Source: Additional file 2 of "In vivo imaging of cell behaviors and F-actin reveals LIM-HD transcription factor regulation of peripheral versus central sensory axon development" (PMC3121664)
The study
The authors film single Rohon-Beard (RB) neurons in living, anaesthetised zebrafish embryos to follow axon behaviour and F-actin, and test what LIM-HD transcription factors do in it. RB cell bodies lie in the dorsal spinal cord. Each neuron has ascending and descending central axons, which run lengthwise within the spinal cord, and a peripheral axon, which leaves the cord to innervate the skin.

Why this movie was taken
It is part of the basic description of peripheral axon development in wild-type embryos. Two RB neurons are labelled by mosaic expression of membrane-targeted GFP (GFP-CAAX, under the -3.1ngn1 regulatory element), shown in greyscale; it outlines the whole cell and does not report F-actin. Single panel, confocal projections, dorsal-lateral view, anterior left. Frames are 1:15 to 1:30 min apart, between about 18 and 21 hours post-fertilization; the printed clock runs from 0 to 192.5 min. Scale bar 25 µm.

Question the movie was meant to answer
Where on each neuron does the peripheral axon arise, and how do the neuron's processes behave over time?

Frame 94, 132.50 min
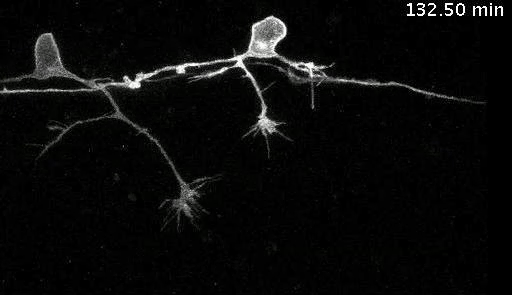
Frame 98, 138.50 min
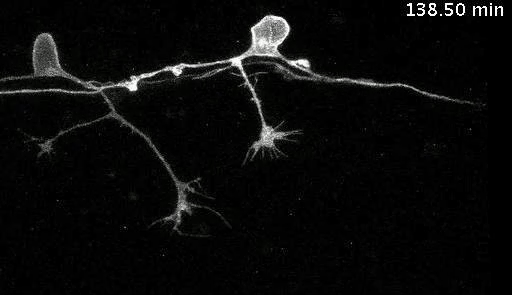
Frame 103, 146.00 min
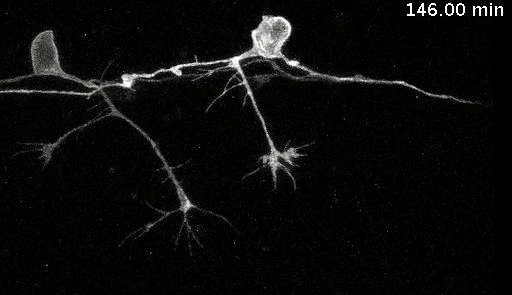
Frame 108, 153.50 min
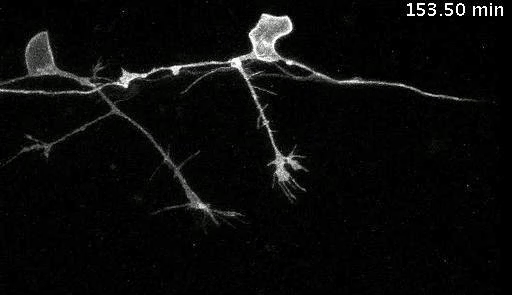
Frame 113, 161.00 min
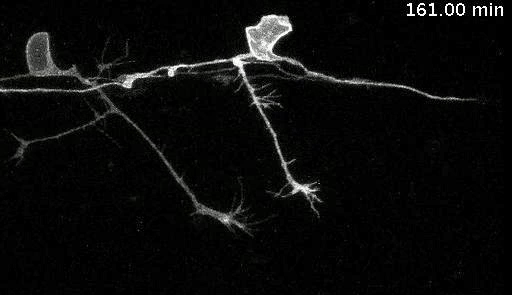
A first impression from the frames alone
Both peripheral axons slow, spread and split at about the same dorsoventral level, at different times. Frames: the anterior neuron's leading cone reaches this depth by about 132-138 min, then opens into several processes and makes little ventral progress until it shifts posteriorly. The posterior neuron's cone reaches a similar depth at about 164-167 min and there splits into the arms that survive. Inference: a positional feature such as a change in skin substrate, a basal lamina boundary or a myoseptum-related cue may trigger pausing and branching. This competes with the contact-repulsion reading of the anterior cone's turn, because its pause began well before the neighbour was near. My depth estimate is by eye from the scale bar.

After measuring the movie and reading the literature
Two skin-bound axons stall or fork at similar depth
In a live fish embryo, two growing touch-sensing axons each slowed about 46 micrometres below the nerve tract, one stalling without a lasting branch and one forking, but a third normal axon crossed that depth freely and most forks lay elsewhere, so a shared landmark is not shown.

The untested part first: this movie has no skin, basal-lamina or somite label, and the paper's movies give only three wild-type axons whose cones can be followed through the depth in question. A positional cause cannot be proved or ruled out here.

Rohon-Beard neurons send a peripheral axon out of the spinal cord and ventrally into the skin. The first reader proposed that both labelled axons slow, spread and split at one dorsoventral level. I tracked both cones against the labelled central tract, corrected for tilt, and jittered the seeds. Two of two cones slow near 45-47 um. The anterior one stalls for about 15 min (0.80 um/min before, -0.12 during), extends thin processes that do not last, then creeps posteriorly and withdraws dorsally. The posterior one forks there at 167-170 min, and both arms persist; its ventral speed falls by about half (1.14 to 0.51 um/min) and then recovers to 1.61. So the coincidence of depth is real, but only one of two makes a lasting split.

Other evidence goes against a fixed level. The posterior cone slows as much or more at 30-35 and 52-60 um. In S3, the one other testable wild-type movie, the cone crosses 40-48 um at 0.85 um/min without a fork there. Of 16 branch nodes placed in the paper's movies and figures, mostly by eye, 2 lie at 43-49 um and the others from 8 to 87 um. Randomly placed events would match the anterior stall within 2.5 um with probability 0.10 for one event and 0.34 for four. Wild-type RB axons are reported to start 2.22 bifurcations per hour (PMC9596160).

Evidence for a level: the depths agree within about 2 um, Fig 3A's fork is near 48 um, and the Fig 2D myoseptum line is about 53 um below the tract with three arms ending just above it. These keep a weak, probabilistic version alive at about 10%.

The reader was right that the anterior stall began before the labelled neighbour was near: cones about 40 um apart, labelled gaps around 20 um or more. The later dorsal retreat follows a near meeting of filopodia around frame 112, compatible with published contact repulsion but not tested. Unlabelled axons are not excluded.

The source describes continuous branching, and I found no depth analysis (Figs 1-6). I judge this ordinary stop-start growth and forking, with a chance match in depth.

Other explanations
1) Shared positional feature in skin or near the horizontal myoseptum: about 13%. For: 2 of 2 cones slow at matched depth; Fig 3A fork near 48 um; Fig 2D myoseptum line about 53 um below the central tract by eye, three dorsal arms ending just above it. Against: S3 crosses freely (0 of 1), the posterior cone continues to 60 um and slows elsewhere too, 14 of 16 nodes lie outside 43-49 um. Needed and not possible here: tissue label and many neurons.
2) Contact with UNLABELLED peripheral axons: about 8%. Mosaic label, cannot be seen or excluded.
3) Contact with the labelled neighbour causes the anterior stall: under 5%. At 137-146 min cones were 37-41 um apart and labelled gaps about 20-28 um (the threshold misses the thinnest filopodia). Thin filopodia nearly meet only around frame 112. The later dorsal retreat remains compatible with contact repulsion; that was not tested.
4) Drift, tilt or tracking artefact: under 3%. Tract height at each side is stable within about 2-4 px and the stall survives seed jitter.

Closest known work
Nearest: PMC3121664 (opened), the source: RB peripheral axons branch continuously by bifurcation and interstitial branching; no depth relation found.
PMC9596160 (opened by passages): wild-type RB bifurcation 2.22 and interstitial branching 0.99 per neuron per hour, 13% of bifurcations retract, sister branches diverge, contacting axons retract or turn. Same behaviour; no depth or pause analysis in the passages read.
PMC5397401 (opened by passages): RB branching and microtubules; no depth relation seen.
PMC3549987 (opened by passages): zebrafish CaP motor axons do bifurcate at a fixed place, the ventral extent of the myotome, about 73 um from the cell body; same idea, different neuron and tissue.
Sagasti 2005, Liu and Halloran 2005: not opened, known as cited in PMC9596160.
Left as new: only the two-neuron depth coincidence, which is not established as a rule.

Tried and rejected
First right-side tract fit was clipped at its search limit and redone. First gap measurement crashed and was redone. My first reading that the posterior cone only slowed by about a third was revised: the jitter test shows about half. My first statement that no frames repeat was corrected: frames 1-2 are near-duplicates. Rejected: tilt artefact for the depth match; labelled-neighbour contact for the anterior stall. Positive control: the speed measure that finds no stall in S3 at 40-48 um does find the anterior stall.

